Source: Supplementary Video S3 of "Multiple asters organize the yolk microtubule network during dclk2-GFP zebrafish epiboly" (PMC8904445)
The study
The authors use light-sheet and confocal microscopy to examine how microtubules are organised around the large, spherical yolk cell of transgenic zebrafish embryos during epiboly, when cell layers thin and spread over the yolk from the animal towards the vegetal pole.

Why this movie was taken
It gives an overview of the whole embryo over time. The embryo is from the line Tg(XlEef1a1:dclk2a-GFP), with no drug treatment described. The single grey-scale signal is dclk2-GFP, a fusion protein that binds microtubules. Light-sheet time-lapse with simultaneous illumination from two sides and detection from two sides; left panel, vegetal view; right panel, animal view. Light refraction by the lipid-filled yolk degrades the image and can leave a blind central region. The authors added white arrows to some structures. 168 time points, one every 5 min, about 14 h; the printed clock (h:min) runs from 00:00 to 13:55. Scale bar 100 µm.

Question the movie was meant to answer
How are microtubules arranged over the yolk surface, and does this arrangement change during epiboly, and if so when and where?

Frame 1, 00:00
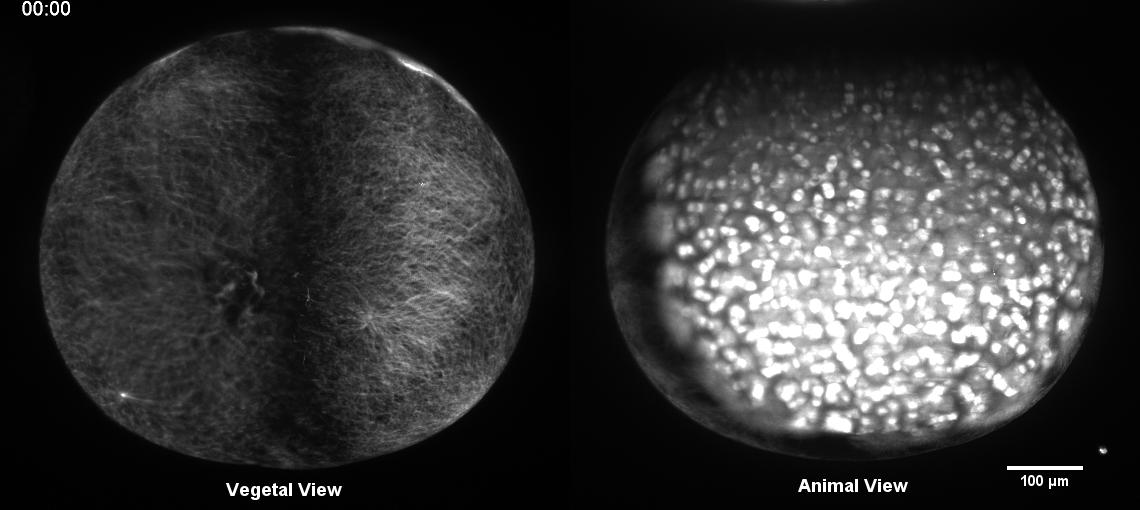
This zebrafish embryo is a blastoderm sitting on one giant yolk cell. The blastoderm has an outer enveloping layer over deep cells. At its margin a nucleated rim of the yolk cell, the yolk syncytial layer, forms, and beyond that a thin, nucleus-free cytoplasmic layer wraps the yolk. Earlier work showed that epiboly combines thinning of the blastoderm by cell intercalation with actomyosin tension around the margin. It also showed that yolk microtubules, many running animal to vegetal from the syncytial layer, support normal epiboly: disrupting them causes moderate delays (PMC12912265). dclk2-GFP binds microtubules, so this movie can test whether that array is uniform and whether it is remodelled as the cells spread. DCX-domain proteins also stabilise and bundle microtubules (PMC7948412), so the label itself may shape the array.

The embryo is probably in the blastula stage, before epiboly. Large blastomeres, nearly all carrying a bright labelled body at once, end at a clear margin in the animal view, with bare yolk beyond, and no cells cover the yolk face in the vegetal view. That yolk surface already carries a dense mesh of fine microtubules: some run roughly parallel in broad fans, while others converge loosely around a small dark patch with short bright fragments. The bodies in the blastomeres probably include many spindles and asters, but saturation hides which. The dark central band is probably optical, so it cannot be read as yolk lacking microtubules.

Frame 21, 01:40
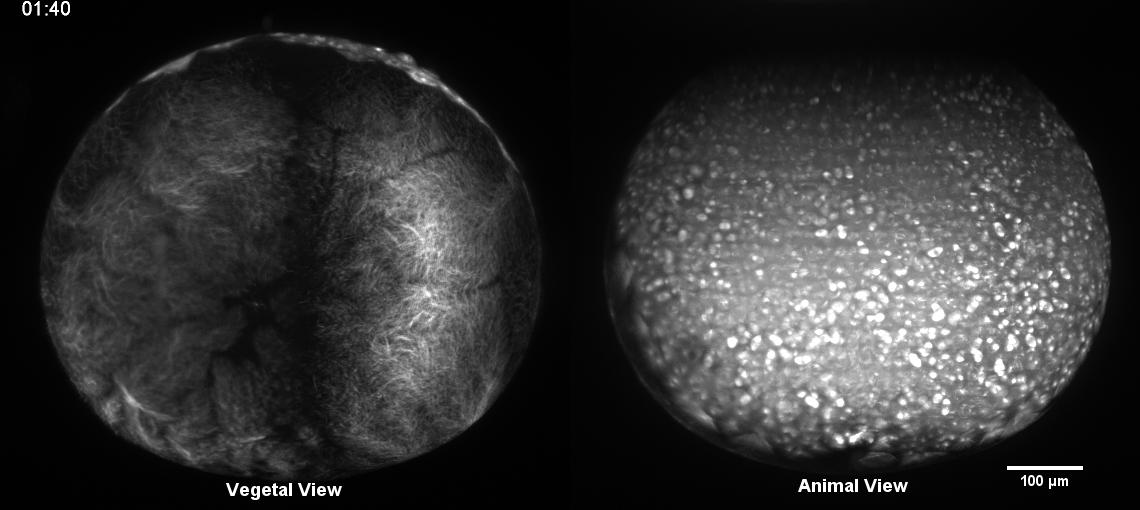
The blastomeres are leaving near-synchronous division for longer, staggered cycles. At the start almost every cell carries a bright dclk2-GFP body; at 00:15 nearly all show only faint, curved arrays, and by 00:30 the bright bodies are back together. They fade again by 01:00, and a third, weaker wave around 01:20 lights only a changing subset of smaller, more crowded cells. The bright bodies are therefore probably mitotic spindles, and the lengthening from about 30 to about 50 min with loss of synchrony fits the midblastula transition, when zygotic transcription rises. The syncytial layer may only be forming.

The yolk surface moves with these waves: as each fades, around 00:40 and 01:20, the mesh shifts toward the blastoderm by up to about 15 µm, then drifts back. Rounding and flattening of dividing blastomeres could reshape the yolk, though rocking of the embryo is possible. Meanwhile the fairly even mesh gradually breaks into swirled patches with thicker, curved bundles. Dark clefts separate them and branch from the vegetal patch by 01:40, so the array is being remodelled before obvious epiboly. Bundling, or cortical flow dragging microtubules, could explain this; the clefts may be microtubule-poor lanes or surface folds.

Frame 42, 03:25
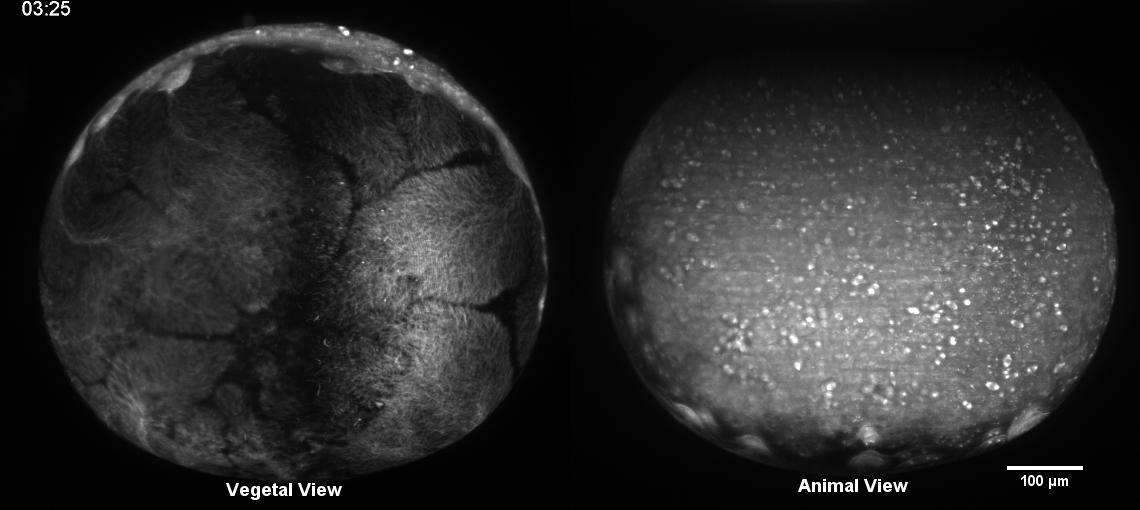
The blastoderm is dividing less often. Bright spindle-like bodies become smaller and sparser between 01:40 and 03:25, leaving scattered mitoses over a more even haze of labelled cytoplasm. This supports cycle lengthening after the midblastula transition. Just beyond the blastomeres, small, regularly spaced bodies are sharp from 01:55 to 02:30. They blur in a wave along the margin by 02:40, then return smaller and closer together on one side by 02:50–03:05 before fading. They are probably centrosomal asters and spindles of the yolk syncytial nuclei passing through a late division wave: a companion recording of dividing yolk nuclei shows similar bright paired bodies, although small marginal cells would look alike. On the vegetal side, the blastoderm rim turns from a thin beaded strip into a thicker, smoother band. Epiboly may be starting, but the yolk mesh itself also drifts vegetally by about 20 µm, so tilt or whole-surface movement accounts for some of this.

Over the yolk, the thick, curved bundles give way to a finer, more evenly combed mesh, while clefts stay between the same domains, lengthen and widen, especially toward the blastoderm side. The array is thus sorting into domains with sharp borders. Companion confocal views at a later stage show similar borders as lanes poor in fibres between neighbouring arrays, so microtubule-poor lanes are likely here, though surface folds remain possible.

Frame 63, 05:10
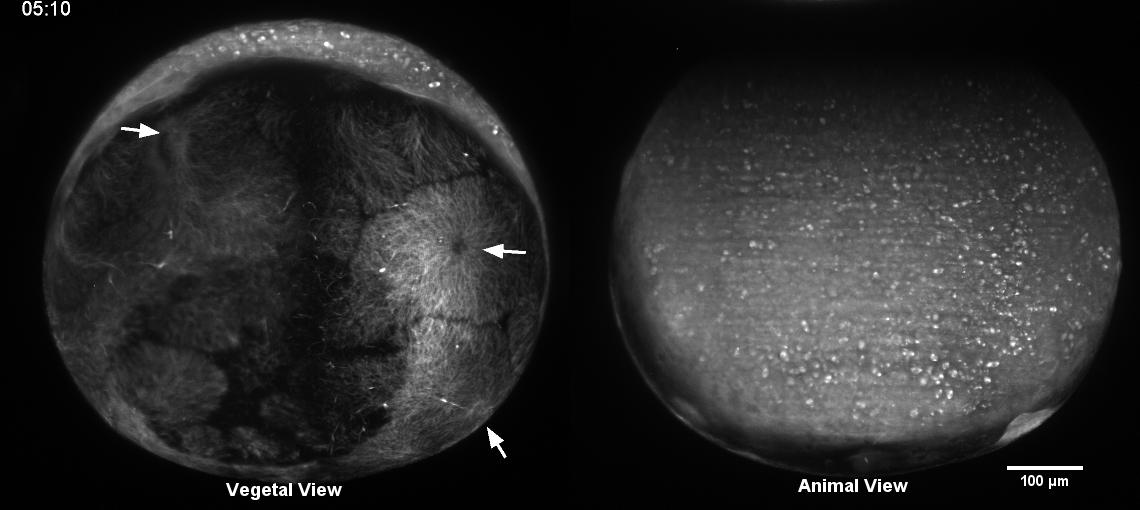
Epiboly is now under way. The blastoderm margin advances on both faces of the embryo, mostly after 04:00: its rim deepens in the vegetal view, and in the animal view the bright mounds just beyond the margin are mostly covered or lost from view. A simple tilt would advance one side and withdraw the other. The yolk mesh also drifts vegetally by about 20 µm, so the cells' gain over it is still small. Scattered mitoses continue, so the cells spread while still dividing.

The yolk microtubules are reorganising within their domains. Near the blastoderm, the clefts that were widening now narrow, while gaps nearer the vegetal pole enlarge and one domain rounds into an island. In the brightest domain, a combed mesh becomes a radial array around a small dark centre, faint at 04:50 and clear by 05:10. Depth views of this same array show a smooth labelled layer at 04:00, a slight bump by about 04:20 and an inward dent at the centre by 04:55, so the dark centre is probably where the layer dips into the yolk. In a neighbouring domain a denser strand persists near the margin from 04:20, perhaps a second array beginning, and bright bundles appear in another by 04:40. The radial array resembles an aster, but dclk2-GFP cannot show whether microtubules nucleate there or are gathered by motors or cortical flow. This piecemeal change favours local remodelling over uniform stretching by the advancing margin.

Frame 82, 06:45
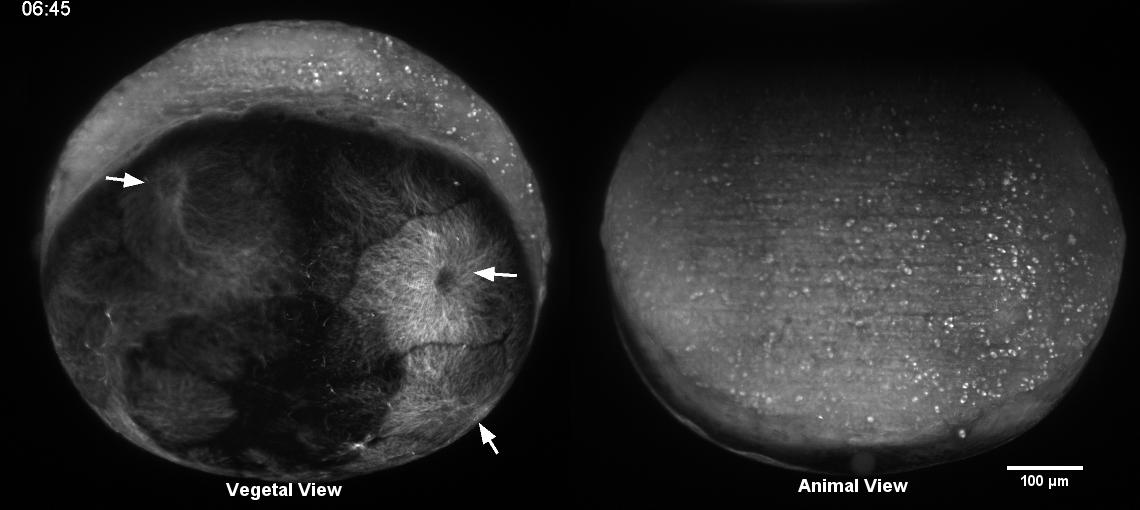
The blastoderm keeps spreading over the yolk. Its margin moves throughout and speeds up from about 05:25, covering roughly 60 µm in projection, while scattered mitoses continue. From 06:15, streaks and small folds run parallel to the margin. They may mark circumferential tension in the yolk syncytial layer: in other zebrafish work, the external syncytial layer ahead of the enveloping cells becomes convoluted and narrows by contraction (PMC8585776).

Ahead of the margin, the yolk microtubules stay in discrete domains. The large radial array persists throughout and shifts vegetally by about 35 µm as a unit, so it is a lasting structure rather than a chance crossing of fibres, and the margin is closing on it. Displacement of the yolk cortex or slight embryo tilt could explain the shift. Its dark centre grows more distinct, and depth views of this array show the labelled layer dipping further into the yolk by about 06:25. In a neighbouring domain, the strand curls into a bright arc around a small dark centre with radiating fibres by 05:45–06:15; the arc loosens by 06:45 but does not disappear. In a third, seen obliquely at the embryo's edge, a bright bundle gives way to fibres converging on one point by about 06:25. Aster-like organisation is therefore probably not unique to one domain, and the arrays mature at different times.

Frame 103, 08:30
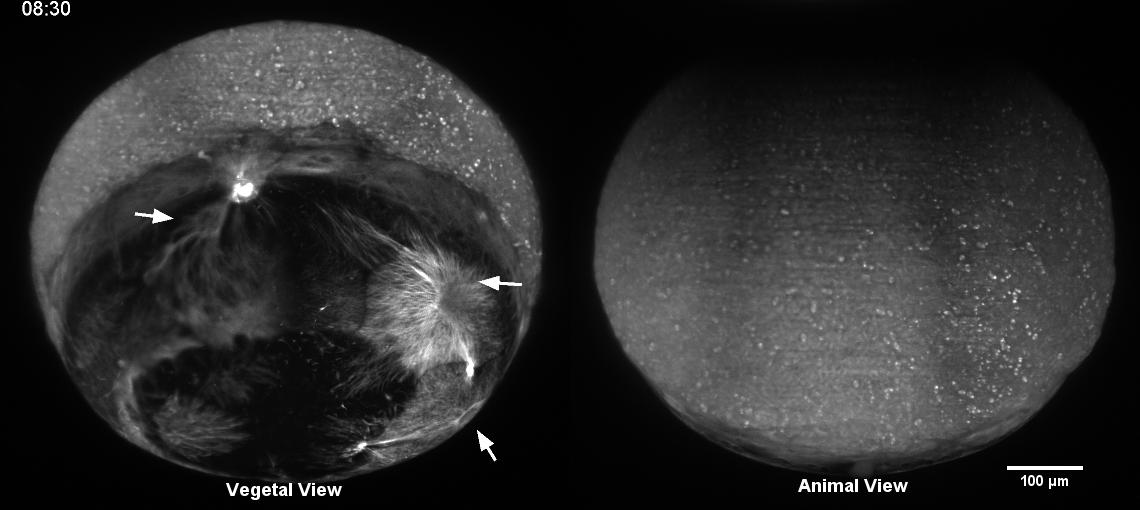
The yolk array is reorganising around a few foci as epiboly continues. The blastoderm margin keeps advancing, and a smooth belt opens between the granular cell layer and the bare yolk, clear from 07:20. It is probably exposed yolk syncytial layer: in a second embryo of this line such a belt carries dark, round, nucleus-like holes. Enveloping cells leading the deep cells could look similar.

At the belt's edge, a rimmed pit at 06:50–07:00 gains a compact, intense focus by 07:05, which grows and acquires radiating fibres by 07:50. Microtubule gathering or local nucleation could produce it, but so could a cell cluster or a yolk lesion. In the neighbouring domain, the second array's arc closes into a ring about 30 µm wide by 07:40, fills in by 08:05 and opens into curved strands by 08:20, now directed toward the focus. In the third, at the embryo's edge, a rimmed hollow opens from 07:25. Companion recordings show such round centres in other mature yolk arrays, so ring and hollow probably mark centres dipping into the yolk.

The large radial array persists. Its dark centre is sharp until about 07:50, then widens and greys; depth views show the dip remaining but broader and filled with labelled material, so this is a change of shape rather than loss. Straight bundles span its marginward border, as if under tension. A bright body appears at its vegetal edge by 08:00, so the domain borders are not fixed barriers.

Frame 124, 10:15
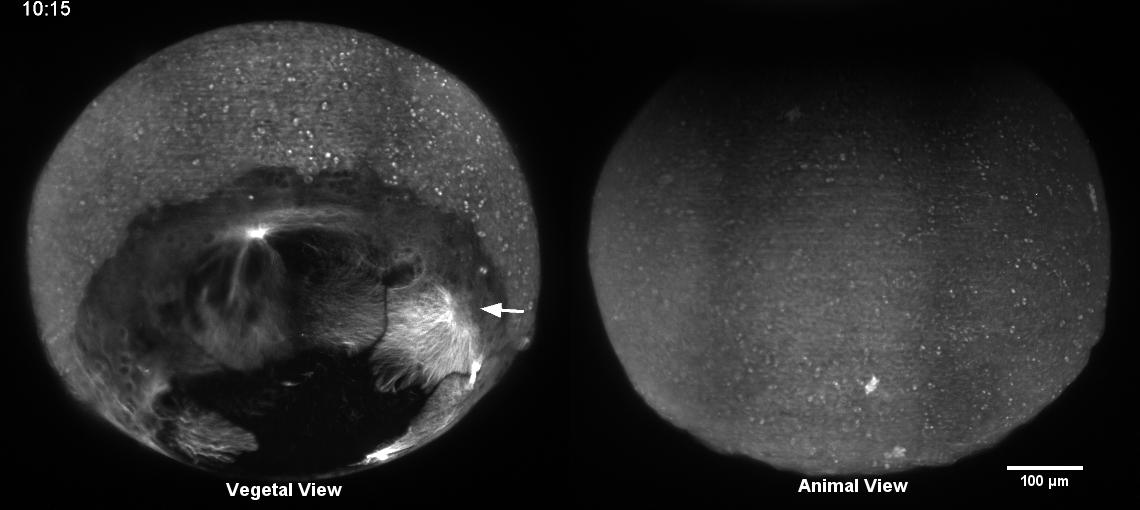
The blastoderm and the smooth belt ahead of it are advancing together, and the yolk array is being consumed from its margin side. The belt's vegetal rim leaves the animal view by about 09:40. In the vegetal view, belt replaces the marginward half of the large radial array: its grey centre is last clear around 09:20–09:40, and by 10:15 only a vegetal-facing fan remains. The belt may cover these microtubules, or the advancing syncytial layer may absorb or disassemble them.

The straight bundles persist until about 09:40, then break up as the belt arrives, and a rimmed pit opens there by 10:15. A thin dark seam sharpens between the fan and the combed neighbouring mesh, while stray fragments in the vegetal gap thin out, suggesting local microtubule loss.

The focus at the belt's edge moves vegetally with it, becoming more compact, and takes over the second array: by 09:15 that array's strands run into the focus as thick cables, with dark gaps opening between them, and by 10:15 fewer remain. A circumferential band strengthens from 09:40. This favours microtubules being gathered at a moving boundary, although a lesion at the focus is not excluded.

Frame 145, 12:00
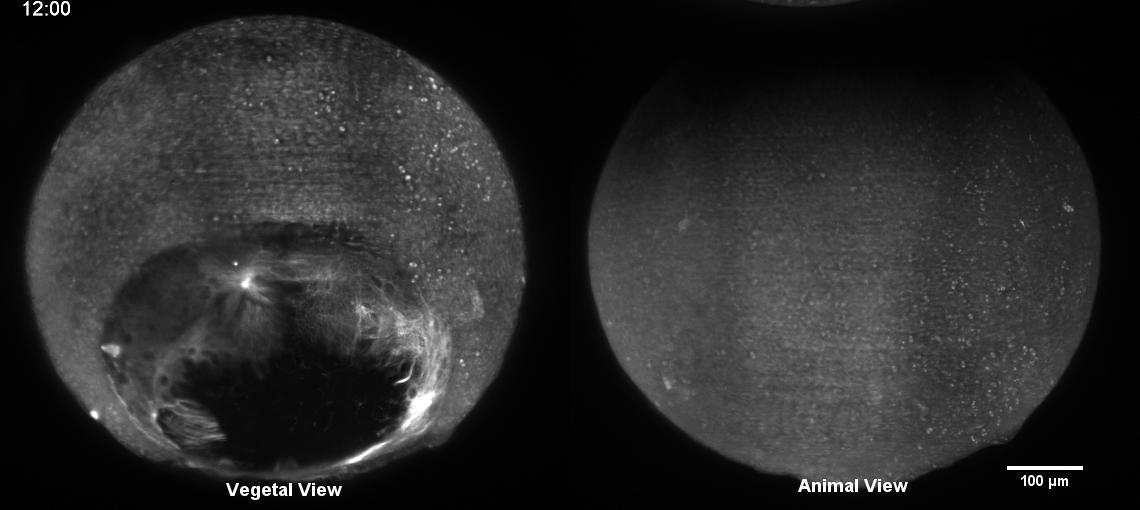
The embryo is closing over the yolk, and the yolk array is collapsing from separate domains into a rim around the remaining vegetal opening. The cell margin keeps advancing, by roughly 70 µm near the focus, where the belt keeps about its width. The advance becomes jerky: at 10:55, then about every 15–20 min, cells, belt and fan on the blastoderm side jump 10–20 µm vegetally within 5 min and partly recoil, while the opposite rim barely moves. Pulsed contraction of the margin could do this, but slipping or rolling of the embryo is not excluded. Beside the former radial array, cells now nearly abut the yolk fibres.

The fan survives until about 11:25, then breaks up. By 12:00 curved bundles following the margin have largely replaced it, and the adjoining strip of mesh was already squeezed into a dense band by 11:10. Such bundles could arise if the contracting margin compresses and realigns existing microtubules, but new assembly is not excluded. The seam blurs from 11:25 and is lost by 12:00, so domain identity ends as the belt arrives. The pit closed by 10:50, making a lasting lesion there unlikely. Small dark rounds, some ringed by fibres, follow with the belt; they resemble the yolk syncytial nuclei seen in companion recordings.

The focus still travels with the belt edge, but is smaller with shorter vegetal fibres, as expected if the array attached to it is being consumed.

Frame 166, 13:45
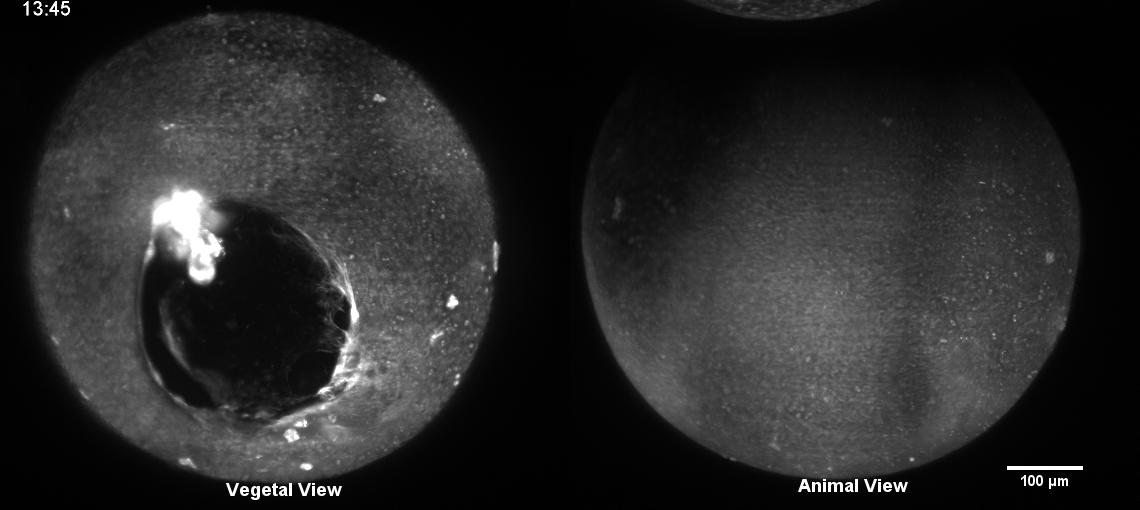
The embryo continues to close over the yolk, leaving almost no vegetal microtubule network. The opening narrows from roughly 440 to 285 µm and becomes rounder; its shift away from the embryo's edge suggests some tilting too. The smooth belt is barely distinguishable by 13:10, so the cells now nearly meet the bare yolk. The focus's radial fibres and the surrounding mesh disappear by then, and the remaining microtubules run mainly along the rim, as expected if a contracting margin gathers and aligns them while others disassemble.

The focus almost vanishes at 12:25–12:35, flares within five minutes to a saturated spot at 12:40, briefly with a few radial fibres, and by 13:15 is a lobed mass protruding over the yolk. It is therefore unlikely to be simply a shrinking microtubule aster; clustered or extruded cells, or a yolk lesion, look more plausible.

Opposite sides of the rim differ: one opens a dark slit from about 12:25 that widens into a crescent between the cells and a curved strand, while the other forms scalloped, arch-like attachments by 13:30. Uneven tension or local yolk-cortex detachment could explain both. A second embryo of this line almost closes its opening without such a mass, so closure here may not be entirely normal.

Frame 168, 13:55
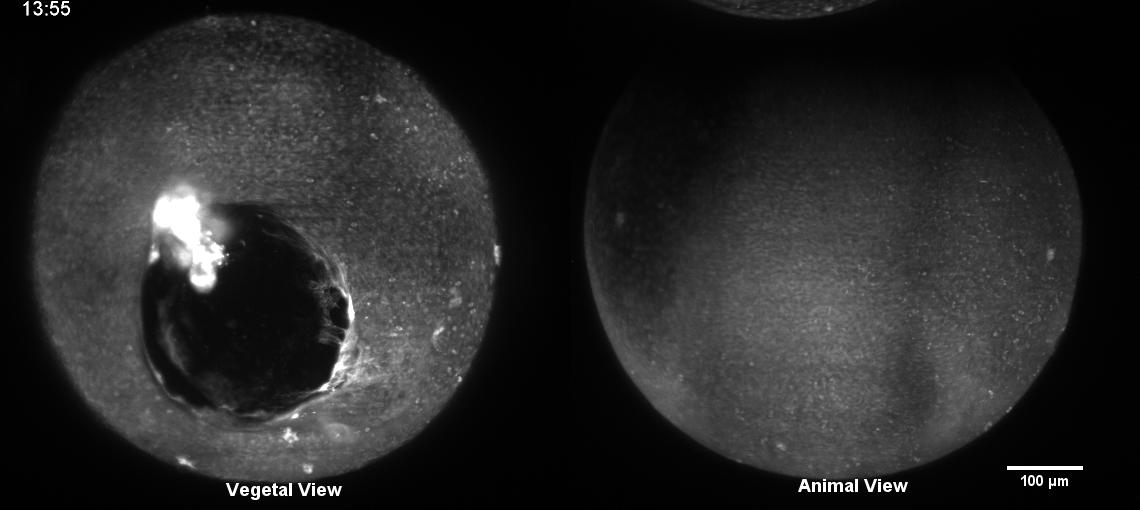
The embryo is still short of closing over the yolk, and its margin hardly advances in these last ten minutes. The opening remains about 280 µm across, although the average rate since 12:00 would have narrowed it by roughly 15 µm. The interval is too short to prove a stall.

The remaining vegetal microtubules are still confined mainly to the rim, but their attachments keep changing. On the scalloped side, the dark gap between rim and yolk strands enlarges by 13:55, while the thin arch below it disappears, leaving short frayed bundles. On the opposite side, the curved strand dims and blurs. This fits the yolk cortex peeling or tearing from a tensed margin, although movement out of focus could dim the strand. The saturated mass persists and its granular lobe reaches slightly farther over the yolk, favouring extruded material or damaged yolk cortex over an aster.

Overall, the array changed from a broad mesh to local domains and foci, then to rim bundles. With closure possibly abnormal, this last state may not represent normal late epiboly.

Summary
This zebrafish embryo spreads a sheet of cells over one giant yolk cell, whose surface carries its own microtubule network. From 00:00 to about 00:35 the blastomeres cycle nearly in synchrony; their dclk2-GFP bodies, probably spindles, then light up in slower, staggered waves and become sparser by 03:25, consistent with cell-cycle lengthening around the midblastula transition. Meanwhile the yolk's dense, fairly continuous mesh separates into domains with sharp borders. The blastoderm margin advances clearly after 04:00. A radial array forms by 05:10 around a centre that dips into the yolk and keeps its form for over four hours; two others mature later, while a smooth belt, probably yolk syncytial layer, opens ahead of the cells. As the belt advances, its edge focus draws in the second array's strands by 09:15, and from about 09:40 belt replaces the domains. From 10:55 the surface moves in repeated jerks. By 12:00 curved bundles follow the rim, and by 13:55 few microtubules remain around an opening still about 280 µm across. Margin contraction could align and crowd them while others are lost, but the movie does not measure force or microtubule turnover.

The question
The movie partly answers it. Yolk microtubules do reorganise: a broad mesh with local fans (00:00) becomes separate domains (03:25), then at least three aster-like arrays and straight bundles on the exposed vegetal yolk (about 04:50–08:30), and finally rim-parallel bundles (12:00–13:55). Patterning begins before obvious epiboly, differs between regions, and is erased from the margin side as the belt arrives. The network is therefore neither static nor simply a uniform animal-to-vegetal array. Limits are the single embryo, the blind central band, hidden microtubules beneath the blastoderm, and possibly abnormal closure. Development is also slow: 14 h from the blastula does not complete epiboly, whereas wild-type embryos reach 60–70% epiboly by 7 h after fertilisation (PMC12912265). The label may matter too, because DCX-domain proteins stabilise and bundle microtubules (PMC7948412), and there is no differently labelled embryo here. Nucleation, polarity and the cause of each change remain unresolved.

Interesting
First, the yolk network splits along clefts before the margin advances clearly. Cortical tension or flow may divide it into mechanical units. I am confident of the splitting, but not of its cause; companion confocal views favour fibre-poor lanes, though surface folds could contribute. Imaging membrane, actin and microtubules together, with laser cuts across clefts, would test this.

Second, a radial array forms far from the visible cell margin, moves as a unit, and sinks at its centre: depth views of the same array show the labelled layer bending inward by 04:55. It could be a microtubule-organising centre, fibres gathered by motors, or a product of dclk2-GFP stabilising microtubules. I am confident of the radial pattern and the dip, but unsure of the origin. EB3 comet tracking, gamma-tubulin imaging, dynein inhibition and an unrelated microtubule label at low dose could distinguish these.

Third, the focus at the belt edge arises beside a rimmed pit at 07:05, takes over a neighbouring array's strands, nearly vanishes, then flares at 12:40 into a lobed mass by 13:15. This may be extruded cells or damaged yolk cortex, possibly hindering closure: a second embryo of this line almost closes without one. I am fairly sure it is not merely an aster. Membrane, nuclear and death markers, several embryos, and lower light doses would test this.

